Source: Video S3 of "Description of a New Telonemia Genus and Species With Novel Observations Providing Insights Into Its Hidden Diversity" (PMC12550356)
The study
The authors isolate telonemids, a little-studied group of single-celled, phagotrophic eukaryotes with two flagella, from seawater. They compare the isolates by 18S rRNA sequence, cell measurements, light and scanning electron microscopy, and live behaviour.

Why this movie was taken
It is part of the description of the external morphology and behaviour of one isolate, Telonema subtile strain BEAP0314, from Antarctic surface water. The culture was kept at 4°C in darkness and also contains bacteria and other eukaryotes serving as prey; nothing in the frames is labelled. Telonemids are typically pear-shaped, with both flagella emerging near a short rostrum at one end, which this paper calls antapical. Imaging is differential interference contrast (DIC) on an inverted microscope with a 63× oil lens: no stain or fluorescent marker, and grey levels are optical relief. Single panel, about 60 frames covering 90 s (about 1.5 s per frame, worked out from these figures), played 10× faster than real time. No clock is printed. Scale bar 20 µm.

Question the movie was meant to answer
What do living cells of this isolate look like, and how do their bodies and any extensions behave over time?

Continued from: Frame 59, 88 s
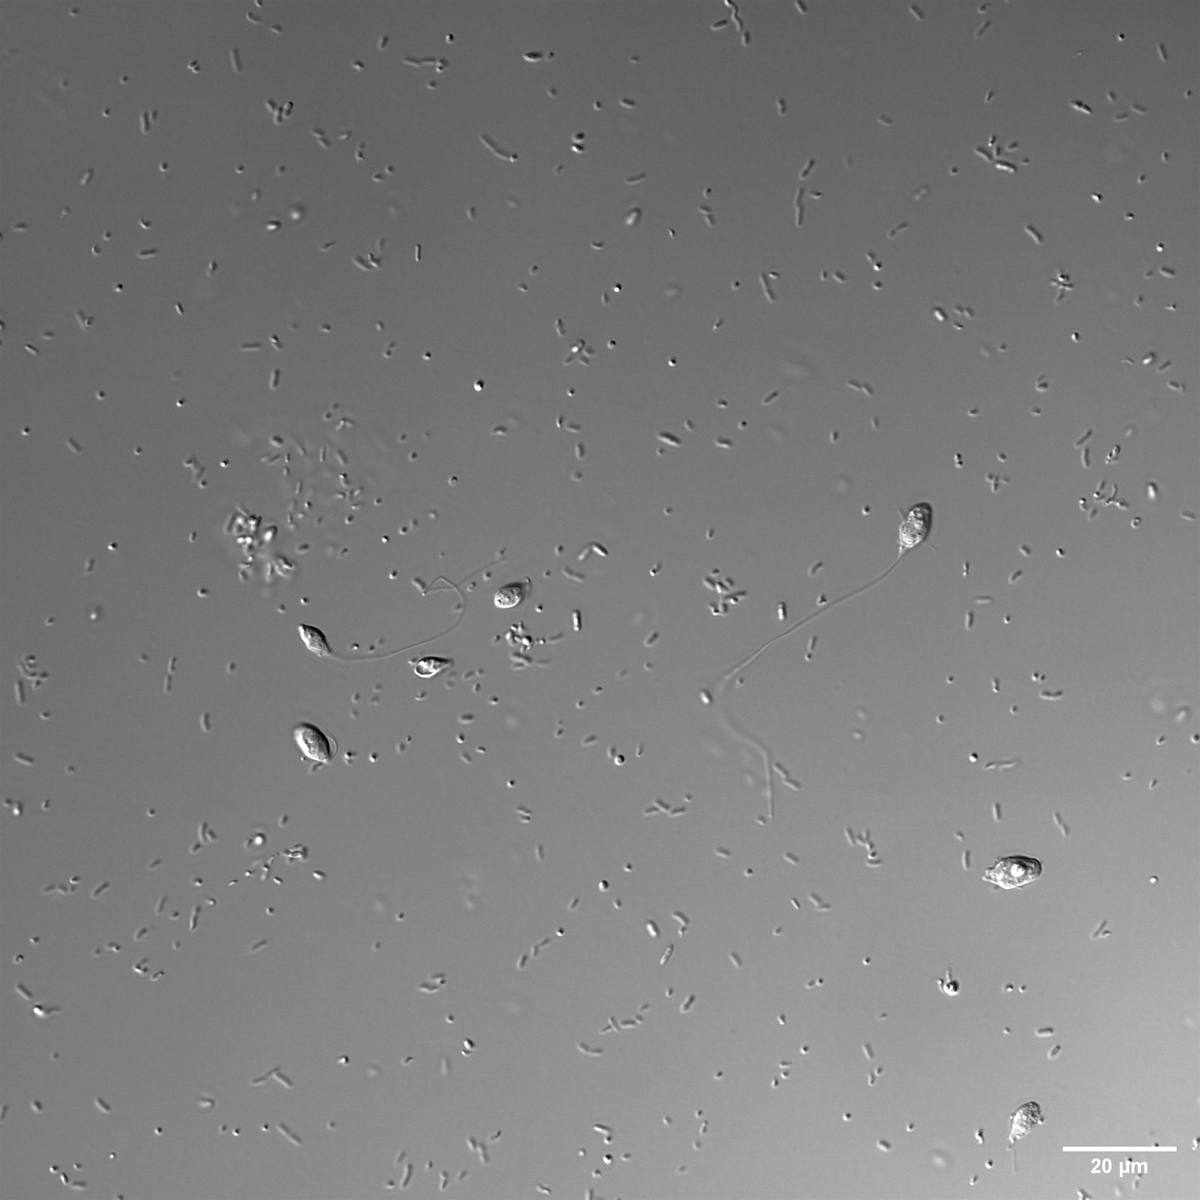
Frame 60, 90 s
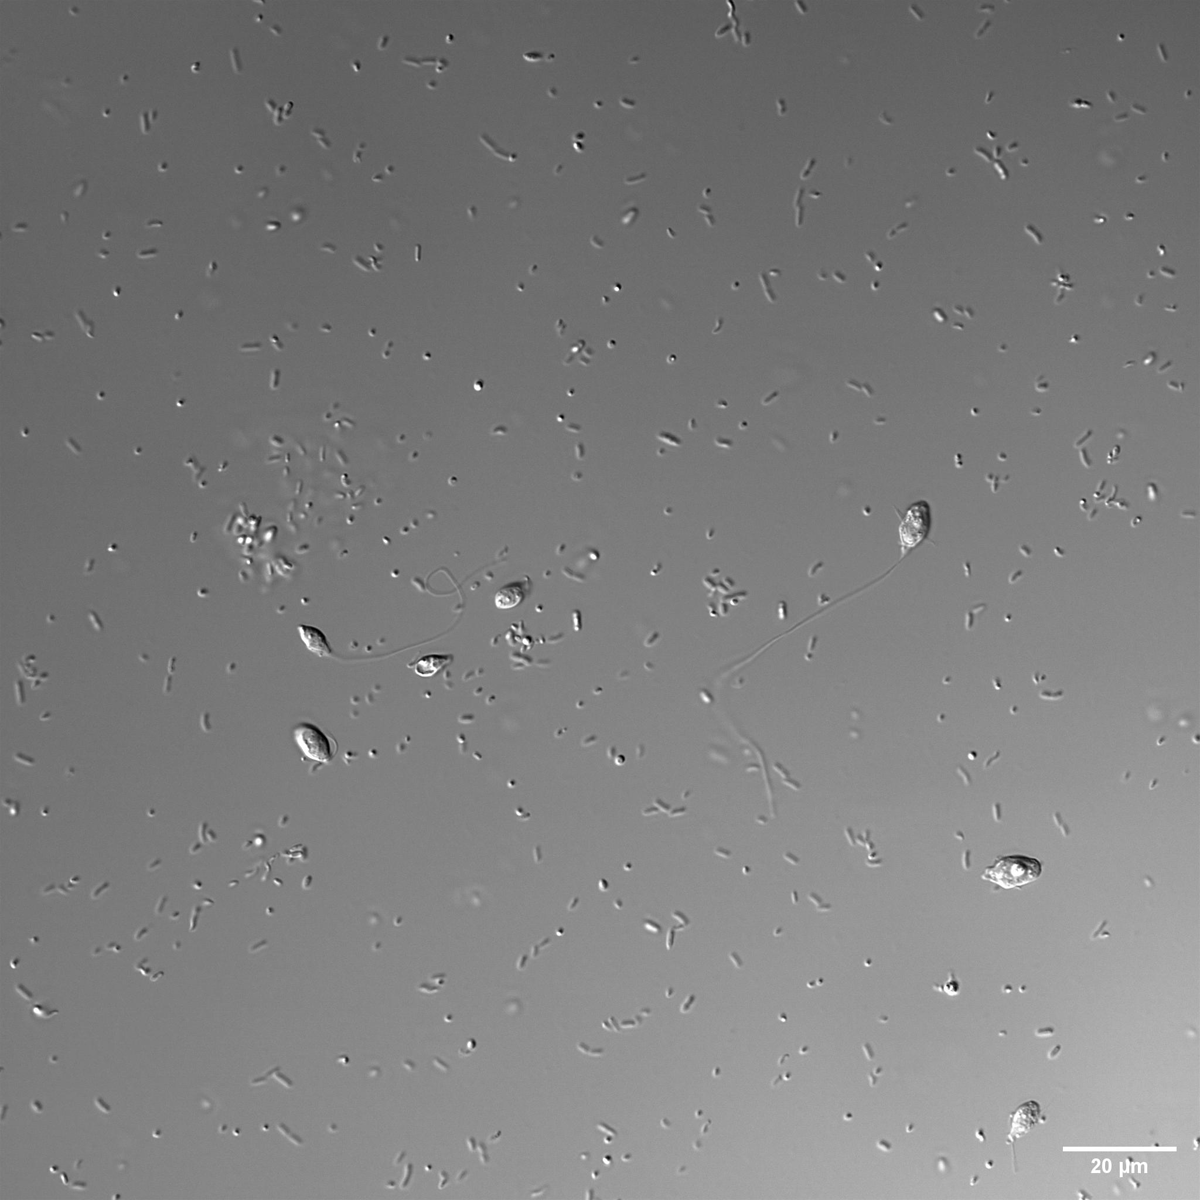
The telonemid is easing the elbow it sharpened by 88 s. The bend moves sideways by about 1 µm and opens, so the stretch leading to it runs straighter, while the free end stays within a few tenths of a micron of its position beside the small bacterium. The outer limb pivots by roughly 10° about that end, as it could if the tip were briefly held by adhesion or drag, but one interval cannot separate this from a coincidental pause, and no capture is visible. The body rocks only a few degrees.

The second cell's angular fold has reopened into a rounded loop within about 1.5 s, with its base and outer stretch in place and the rod-shaped bacterium still beside it. The collapse was therefore a reversible bend that did not carry the bacterium off, best explained by active bending or elastic recovery.

The particle on the third cell's short thread reaches the narrow end of the body, after moving about 4.4 µm inward since 61 s (roughly 0.15 µm/s). In Chlamydomonas, small objects stuck to a flagellum are carried both ways along it by motors inside (PMC3679542); something similar may happen here, but a loosely tethered particle could also wander. It is not seen to be engulfed.

Over the 90 s, the main cell repeatedly bent and unfolded an extension of roughly constant length, mostly in its outer third, without visible feeding. Whether it is a pseudopodium or a modified flagellum would need ultrastructure or tubulin labelling to settle.

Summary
The telonemid stays almost in place while it reorients its body and repeatedly reshapes one very long extension. At 0 s its narrow end points away from the outer extension, whose base loops back around the body. The body swings 60–65° by 2 s, 50–55° more by 14 s, about 20° up to 34 s and 40° between 34 and 46 s, nearly reversing its heading and unwinding the base.

The outer extension straightens by 14 s, folds abruptly at 17 s and reopens to a shallow arc by 27 s. It folds sharply again at 31–34 s and unfolds gradually through 58 s. It hooks at 66–69 s, opens by 81 s, forms an elbow by 88 s and eases by 90 s. Its traced length stays near 60–70 µm, so curvature changes without clear growth or retraction.

Bending concentrated in the outer third, with the proximal part steady and no shared drift of bacteria, suggests locally generated force, probably cytoskeletal, though elastic recoil may contribute. On a third, smaller cell, a particle moves along a short thread and reaches the body by 90 s. No ingestion is visible.

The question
The movie answers this partly. It shows gross form clearly: a pear-shaped, granular body about 9 by 5.5 µm, a single extension several body lengths long, and short, fine filaments on both flanks (15, 46, 70 and 90 s). A blunt projection beside the extension base, probably the rostrum, is clearest at 70 and 90 s. Comparing these frames also shows that the body turns with little shape change while the extension bends, folds and reopens. A second cell has a similar looped thread, and a third a thread of only about 6 µm.

The movie does not establish whether the extension is a pseudopodium or a modified flagellum, or what the flank filaments are. Its length favours a pseudopodium, because flagella of another T. subtile isolate measured only 7.5–9.2 µm (PMC8924772). The third cell's short thread could be an ordinary flagellum. Sampling at 1.5 s could miss beating, and no swimming or feeding is seen.

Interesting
First, the extension folded quickly three times (17, 31–34 and 66–69 s) and opened more slowly. This could mean active bending followed by elastic relaxation. I am fairly sure of the asymmetry, less sure of the cause. Faster imaging with three-dimensional tracing, tubulin and actin labelling, and cytoskeletal inhibitors would test it.

Second, two bends came where a bacterium lay against an extension: the main cell's fold after 61–64 s, and the second cell's loop, which collapsed toward a touching bacterium at 85 s and reopened by 90 s. The extensions might sense touch, but this is a guess. The overlaps may be only in projection, and the fold at 17 s had no visible partner. Presenting beads or bacteria to extensions and counting folds with and without contact would test it.

Third, a particle on the third cell's thread moved inward from 37 s, back outward from about 47 to 61 s, then inward to the narrow end by 90 s. The path is clear, but whether it was carried by motors or wandered while tethered is not, nor whether it was prey. Tracking added beads at high speed, with motor inhibitors, and watching for engulfment would separate these.

